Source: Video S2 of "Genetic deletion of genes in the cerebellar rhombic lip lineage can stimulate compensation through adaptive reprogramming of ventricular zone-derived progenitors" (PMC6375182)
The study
The authors delete Gli2, which encodes the main activator of Sonic Hedgehog signalling, in most granule cell precursors of the mouse cerebellum using an Atoh1-Cre transgene. They study how the cerebellum develops afterwards and how another cell population, the Nestin-expressing progenitors, behaves.

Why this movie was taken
It is the mutant member of a set of live recordings; a companion movie shows a control slice. The sample is a living sagittal slice (cut at 250 µm) of the cerebellar vermis, lobule 2/3, from a postnatal day 8 Atoh1-Cre/+; Gli2 flox/flox; Nes-CFP/+ mouse, cultured and imaged by confocal microscopy. Single greyscale panel: the signal is native CFP from the Nes-CFP reporter, used to mark Nestin-expressing progenitors and cells derived from them. Image stacks every 5 min for 4 h according to the caption (the main text says about 6 h). No clock, scale bar or layer labels are visible in the frames.

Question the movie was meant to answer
Do CFP+ cells change position in the mutant slice during imaging and, if so, which cells and in what direction?

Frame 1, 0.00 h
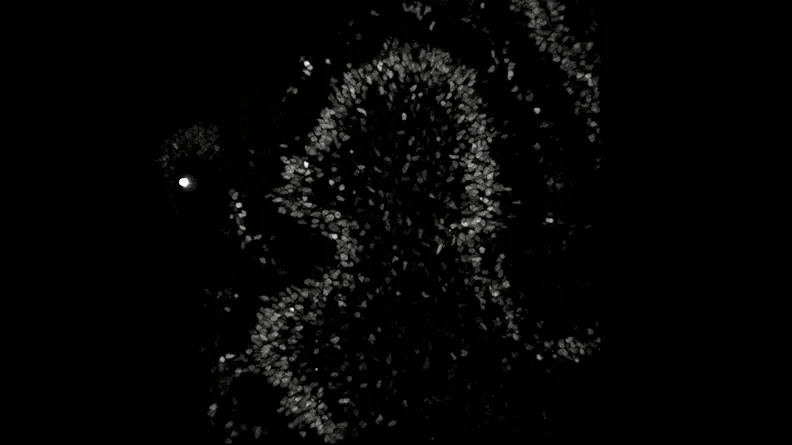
The postnatal cerebellum at day 8 is still building its granule neurons. Granule cell precursors divide in the external granule layer beneath the pia, driven by Sonic Hedgehog from Purkinje cells and read out through Gli2. Their daughters then migrate inward past the Purkinje cells. Here most precursors should lack Gli2, so that layer's supply is compromised. From other work, Nestin-expressing progenitors in the Purkinje cell layer normally make Bergmann glia and other astrocytes, but after irradiation depletes the precursors they can move outward and help replenish them. The recording asks whether they also shift position when the loss is genetic.

At the start, CFP+ cells form a crowded band several cells thick that follows the lobule's contour and dips into the fissure. This is probably the Purkinje cell layer, with progenitors and Bergmann glia mixed, since CFP alone cannot separate them. Sparser CFP+ cells occupy the lobule core, presumably internal granule layer and white matter. Outside the band, the largely CFP-free territory should hold the molecular layer and unlabelled precursors. A few isolated cells and short strings already lie there or near the surface; they could be displaced progenitors or CFP+ cells of the surface or meninges. A single frame cannot show whether any are moving.

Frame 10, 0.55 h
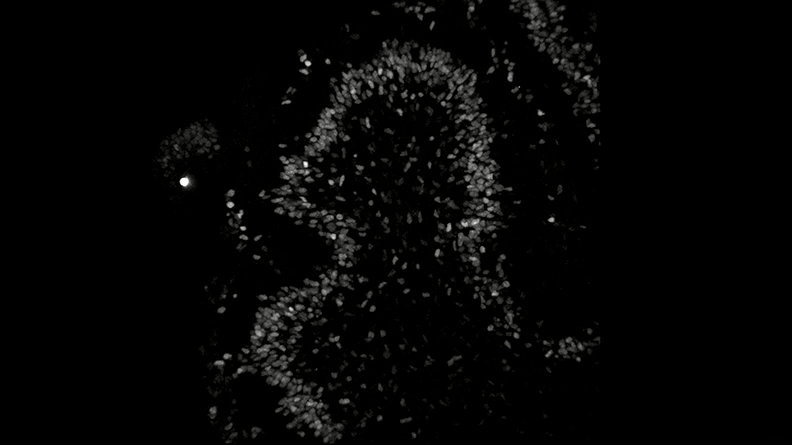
Over the first half hour the CFP+ cells in the lobule core are the most mobile, while the band presumed to be the Purkinje cell layer holds its shape and shows no evident mass departure outward. That fits a band anchored by Bergmann glia, with looser, probably progenitor or immature glial cells beneath it, though CFP cannot tell these apart.

Core cells do not share one heading. Beneath the crest, one elongated cell swings from oblique to nearly parallel with the lobule's long axis and slips deeper by about a cell length, while a neighbour edges toward the crest. Another, near the fissure-side band, stretches with little net displacement. Individual turning and lengthening suggest active motility rather than whole-slice drift, although some cells that appear or vanish may be crossing the focal plane.

Sparse cells near the fissure-side surface also rearrange, several shifting slightly away from the lobule; local slice settling could contribute. Recruitment to the external granule layer is not yet demonstrated.

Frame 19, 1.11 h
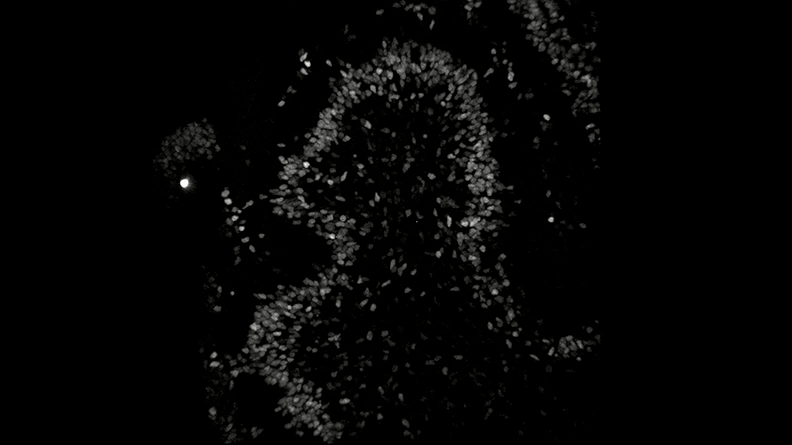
A CFP+ cell at the outer edge of the band, where it projects beside the fissure mouth, leaves the presumed Purkinje cell layer outward, the first clear departure. It barely moves until about 0.86 h, tapers toward the surface at 0.92 h, has left the edge by 1.05 h, and at 1.11 h lies one and a half to two cell lengths out with its thin tip nearly touching the sparse surface string. A dimmer neighbour stays at the band edge throughout, and the mover keeps its brightness and shape from one image to the next, so a different cell rising into focus is unlikely. A slow phase, a tapered front and then a rapid jump fit saltatory migration, with the nucleus following a leading process.

The surface string is active too: one of its cells stretches along the surface before the group rearranges. Farther down, surface cells shift outward, but the neighbouring band moves slightly the same way, so settling explains part of this. Core cells keep turning and making short moves without a shared heading, while most of the band stays in place. One departure does not establish replenishment of the external granule layer.

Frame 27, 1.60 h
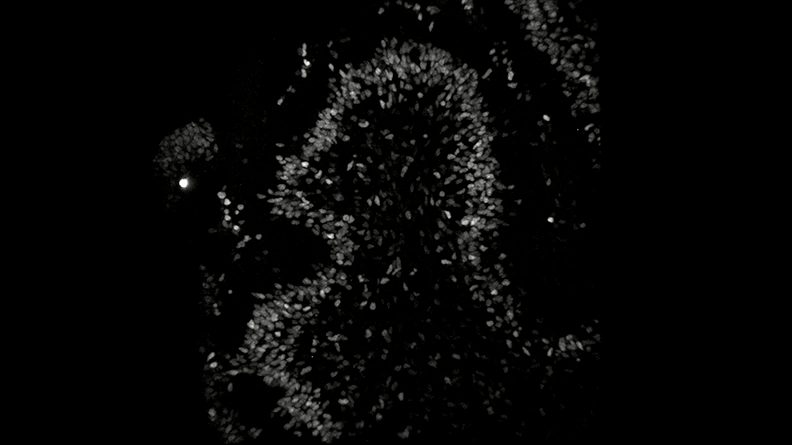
The cell that left the band beside the fissure mouth completes its crossing. Its tip reaches a small bright cell of the surface string by 1.17 h, its body lies against that cell by 1.29 h, and it rests there until about 1.54 h. At 1.60 h it parts from its partner and rounds up on the side facing the band, so contact with the string has not fixed it in place. A CFP+ cell can therefore cross from the presumed Purkinje cell layer to the surface string in under half an hour, but reaching it is not the same as settling there.

Traffic is not only outward. On the crest's fissure-side shoulder, a bright isolated cell outside the band points toward it and creeps inward by about half a cell length, while a dim cell beside it stretches out of the band edge.

Core cells migrate in steps. An elongated cell near the fissure-side band advances about one cell length toward the crest between roughly 1.2 and 1.35 h, then pauses. Another, toward the opposite band, lengthens and shifts sideways toward that band, and a bright cell beneath the crest only swings nearly crosswise, so there is still no common heading. More core cells become visible from about 1.35 h, but the signal rises over the whole slice then, so this need not mean arrivals. The band keeps its thickness.

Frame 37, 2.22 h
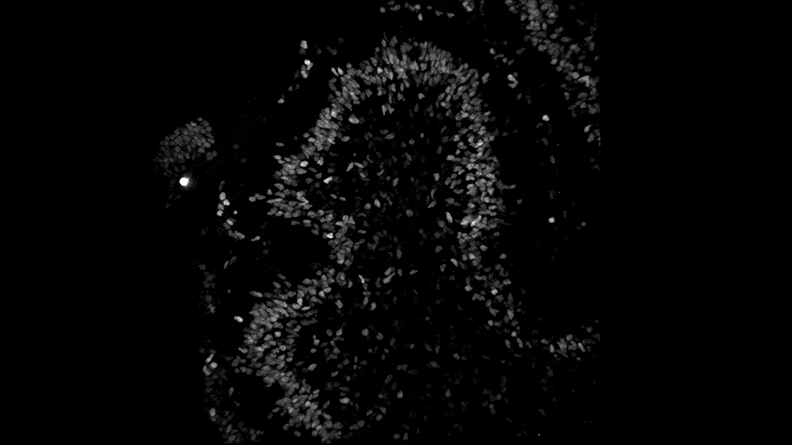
CFP+ cells now cross the presumed molecular layer in both directions. On the band below the fissure, a bright cell at the edge at 1.60 h lies just over one cell length outside by 1.72 h, then pauses and only creeps farther. On the lower bank of the fissure, another stretches out of the band by 2.09 h and stands clear by 2.22 h.

Beside the fissure mouth the movement is reversed. The cell that had rounded up beside the surface string is gone from there by 1.72 h, and a cell of the same brightness lies about one cell length nearer the band, pointing along the line between them. It creeps inward, rounds up by 1.91 h and touches the band's outermost cell by 2.22 h. That band cell never left its place, so this is most likely the earlier migrant coming back. At the crest, an elongated cell that lay still well outside the band makes one jump of more than a cell length inward between 1.72 and 1.85 h, and slips into the band by about 2.1 h.

Rest and jump in both directions fit saltatory nuclear migration, perhaps along Bergmann fibres, which are not visible. In other work, granule cells migrate inward while basket and stellate cells migrate outward through the same layers (PMC5483635), so CFP+ cells of either kind may be present. In the core, one cell beneath the crest nears the fissure-side band by about a cell length, while a bright neighbour stays put.

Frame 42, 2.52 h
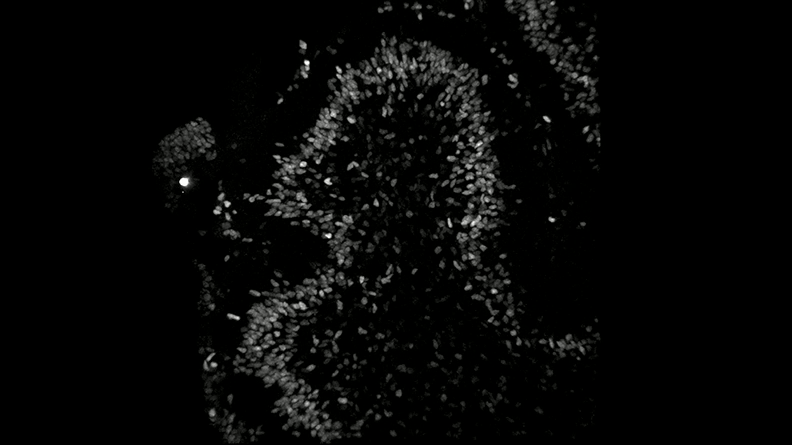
The bright cell that left the band below the fissure advances again, so its outward departure continues after the earlier pause. It steps about half a cell length by 2.28 h, then stretches along its direction of travel and barely moves. That is again step and pause, and it fits saltatory nuclear migration, since the adjoining band shifts far less. The cell that came off the lower bank of the fissure only creeps outward by about half a cell length.

Beside the fissure mouth, the rounded cell that came back from the string rests against the band edge. A smaller CFP+ cell becomes distinct beside it from about 2.46 h as a thin streak and is slightly ahead of it by 2.52 h. It probably slipped past from the band, but a cell entering the focal plane would look similar. Deeper in the gap, an isolated elongated cell mostly lingers, then moves most of a cell length toward the string by 2.52 h, while string cells regroup.

Inward movement ends too: on the crest's fissure-side shoulder, the bright isolated cell that had been creeping toward the band lies against its edge from about 2.28 h. Core cells still turn without a shared heading, and most band cells stay put. Whether outward cells enter the external granule layer or adopt a granule-cell fate remains unresolved.

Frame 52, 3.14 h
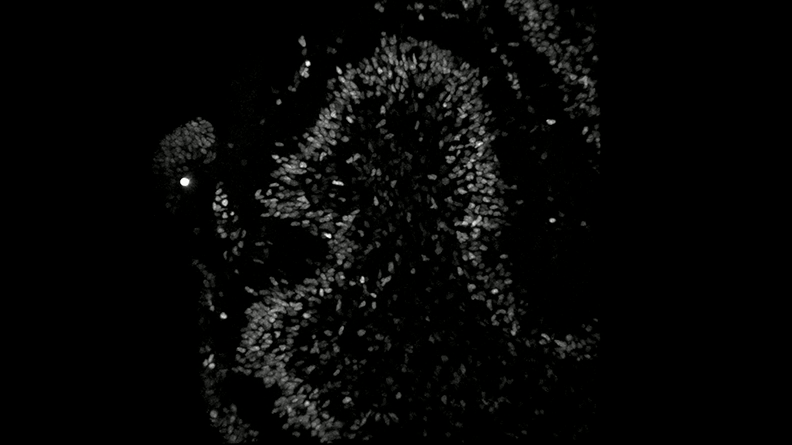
A second CFP+ cell now makes the longest outward journey so far. The elongated cell that came off the lower bank of the fissure advances about one cell length by 2.71 h, nearly pauses until 2.95 h, then advances again. By 3.14 h it is two to three cell lengths farther out, well into the gap between the two banks. The bright migrant below the fissure moves on its own schedule: it stays stretched until about 2.83 h, shortens by 2.95 h, steps a little under one cell length outward by 3.02 h, then rounds up and stops near the sparse surface cells. Pauses and brief jumps in separate cells strengthen the case for saltatory migration, since the adjoining band stays put.

Beside the fissure mouth, two neighbours part in opposite directions. The small leading cell lengthens toward the surface by 2.65 h and reaches the string by 2.83–2.95 h. The rounder one behind it, probably the cell that came back earlier, is pressed into the band edge by 2.65 h and stays. The string gains visible cells and spreads along the surface toward the fissure, so arrival and tangential dispersal may overlap.

In the core, a bright crescent-shaped cell straightens crosswise after 2.71 h and glides about one cell length away from the fissure-side band. Motility alone therefore does not mean outward recruitment, and granule-cell fate remains untested.

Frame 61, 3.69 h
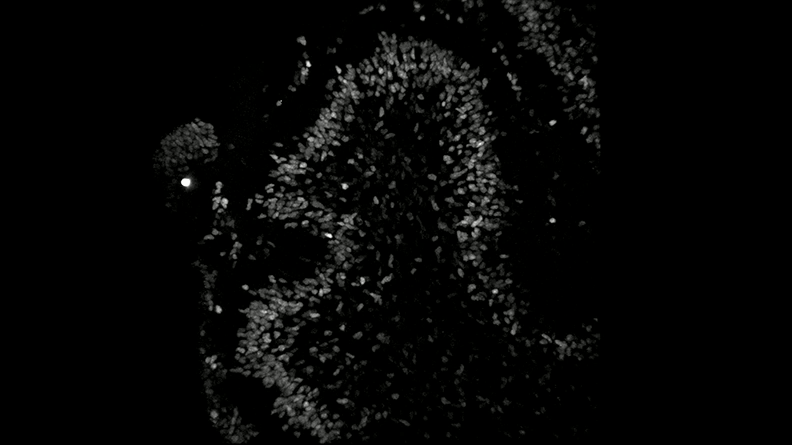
CFP+ cells still move outward, each on its own schedule. Below the fissure, the bright leading migrant rests until about 3.32 h, is stretched outward by 3.38 h, holds that shape through about 3.6 h, then rounds up by 3.69 h about one cell length nearer the surface cells. Behind it, a cell at the band's edge draws away from a dimmer neighbour and is compact by 3.69 h, only about half a cell length farther out. Beside the fissure mouth, the rounded cell that had settled back at the band edge probably leaves again: the outermost cell lengthens toward the string at 3.51 h and stands clear of the band by 3.69 h. The cell that crossed from the fissure's lower bank has stopped in the gap since about 3.3 h.

The bodies appear as compact ovals, without the long fibres expected of Bergmann glia. A nestin-CFPnuc reporter line puts its label in nuclei (PMC5064349), and this one probably does too. The stretching would then be the nucleus squeezing forward before its rear releases, as if pulled from ahead; the leading process would be unlabelled.

The string cells bunch together while others nearby spread along the surface. In the core, the bright crosswise cell rounds up and edges about half a cell length away from the fissure-side band. Departure remains selective, and cell fate is untested.

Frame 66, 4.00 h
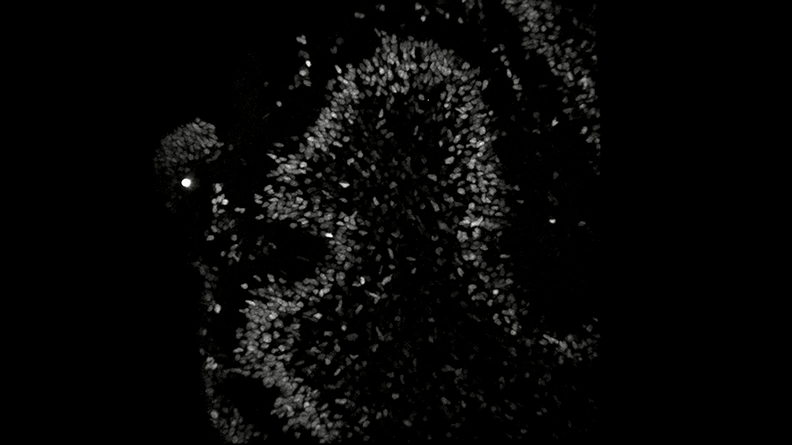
The outermost CFP+ cell beside the fissure mouth now migrates across most of the gap to the surface string, separating clearly from the presumed Purkinje cell layer. It creeps outward while turning from nearly parallel with the surface to oblique, is longest at about 3.82–3.88 h, then jumps and shortens by 4.00 h, ending about one cell length farther out. Turning and stretching before the jump suggest that the front finds its path first and the nucleus is then pulled along. The neighbouring band hardly shifts, so this is cell migration rather than slice settling. If this is the cell that crossed and came back earlier, it is making its second trip out.

A new cell also leaves the band's edge on the lower bank of the fissure: it tapers outward at 3.82 h and is free by 4.00 h. The bright migrant below the fissure and the earlier crosser rest meanwhile, so departing cells step independently of one another rather than responding to a shared, timed push.

The string cells loosen from their bunch without a clear common heading. In the core, the bright cell lengthens crosswise but stays put. Outward movement remains selective; CFP alone cannot show whether these cells settle in the external granule layer, become granule cell precursors, or are interneurons bound for the molecular layer.

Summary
Granule cell precursors need Gli2 to respond to Sonic Hedgehog, so its deletion should deplete the external granule layer. From other work, Nestin-expressing progenitors can help refill that layer after injury (PMC12342822). Throughout the 4 h, most CFP+ cells stay in a thick band, presumed to be the Purkinje cell layer with Bergmann glia. Core cells turn and make short steps without a shared heading. A few cells cross the presumed molecular layer, in both directions. Beside the fissure mouth, one leaves the band at about 0.92 h, reaches the surface string by 1.2–1.3 h, and most likely returns to the band edge by 2.65 h. A small cell crosses to the string by 2.83–2.95 h, and another, perhaps the returned one, crosses most of the gap by 4.00 h. Below the fissure, a bright cell reaches the surface cells by 3.69 h, and one from the lower bank travels about five cell lengths between 1.9 and 3.3 h. Two isolated cells near the crest move inward to join the band. Stretching followed by shortening suggests saltatory migration. Surface cells bunch and spread, so arrival and tangential dispersal may overlap.

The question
Yes: CFP+ cells do change position, in three ways. Core cells move locally in mixed directions. A small subset leaves the outer band toward the surface: beside the fissure mouth (0.92–1.29, 2.46–2.95 and 3.51–4.00 h), below the fissure (1.60–1.72, 2.28, 3.02 and 3.32–3.69 h) and from its lower bank (2.0–3.3 and 3.82–4.00 h). Others move toward the band: beside the mouth (1.60–2.65 h), at the crest (1.72–2.1 h) and on its fissure-side shoulder (1.0–2.28 h). The fissure-side band itself spreads outward by about half a cell length, far less than these moves. In the companion control slice, the band is thinner and steadier, and no cell clearly crosses from band to surface; its few cells outside the band make only small moves. That fits an effect of Gli2 loss, but one slice of each cannot prove it. Layer entry is inferred because no layer markers are visible, and CFP cannot separate recruited progenitors from outward-migrating interneurons or inward-migrating granule neurons.

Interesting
First, a cell that reaches the surface string probably comes back, and two others travel inward at the crest. Arrival may be reversible, or inward movers may be CFP-retaining granule neurons. Confidence is moderate to high for direction and low for identity; photoconvert single cells, track them in three dimensions, then stain for Atoh1 and granule neuron and interneuron markers.

Second, departing cells pause and jump independently. Each may have its own nucleus-pulling cycle, perhaps guided by Bergmann fibres; in granule neurons this cycle needs myosin II (PMC4289176). Confidence is moderate to high for stepping and low for mechanism; image membranes, nuclei and fibres at shorter intervals, and inhibit myosin II.

Third, clear departures cluster around the fissure, while the opposite flank's band loses few obvious cells. Yet in the gap beyond that flank an isolated cell moves away from the lobule by two to three cell lengths, mostly at 0.5–0.7 and 2.8–3.3 h, while another deeper in that gap stays almost fixed. Local precursor loss, guidance cues or cell identity may vary. Confidence is high for that displacement and low for cause; compare several control and mutant slices, then stain for Gli2, precursors and meningeal markers.

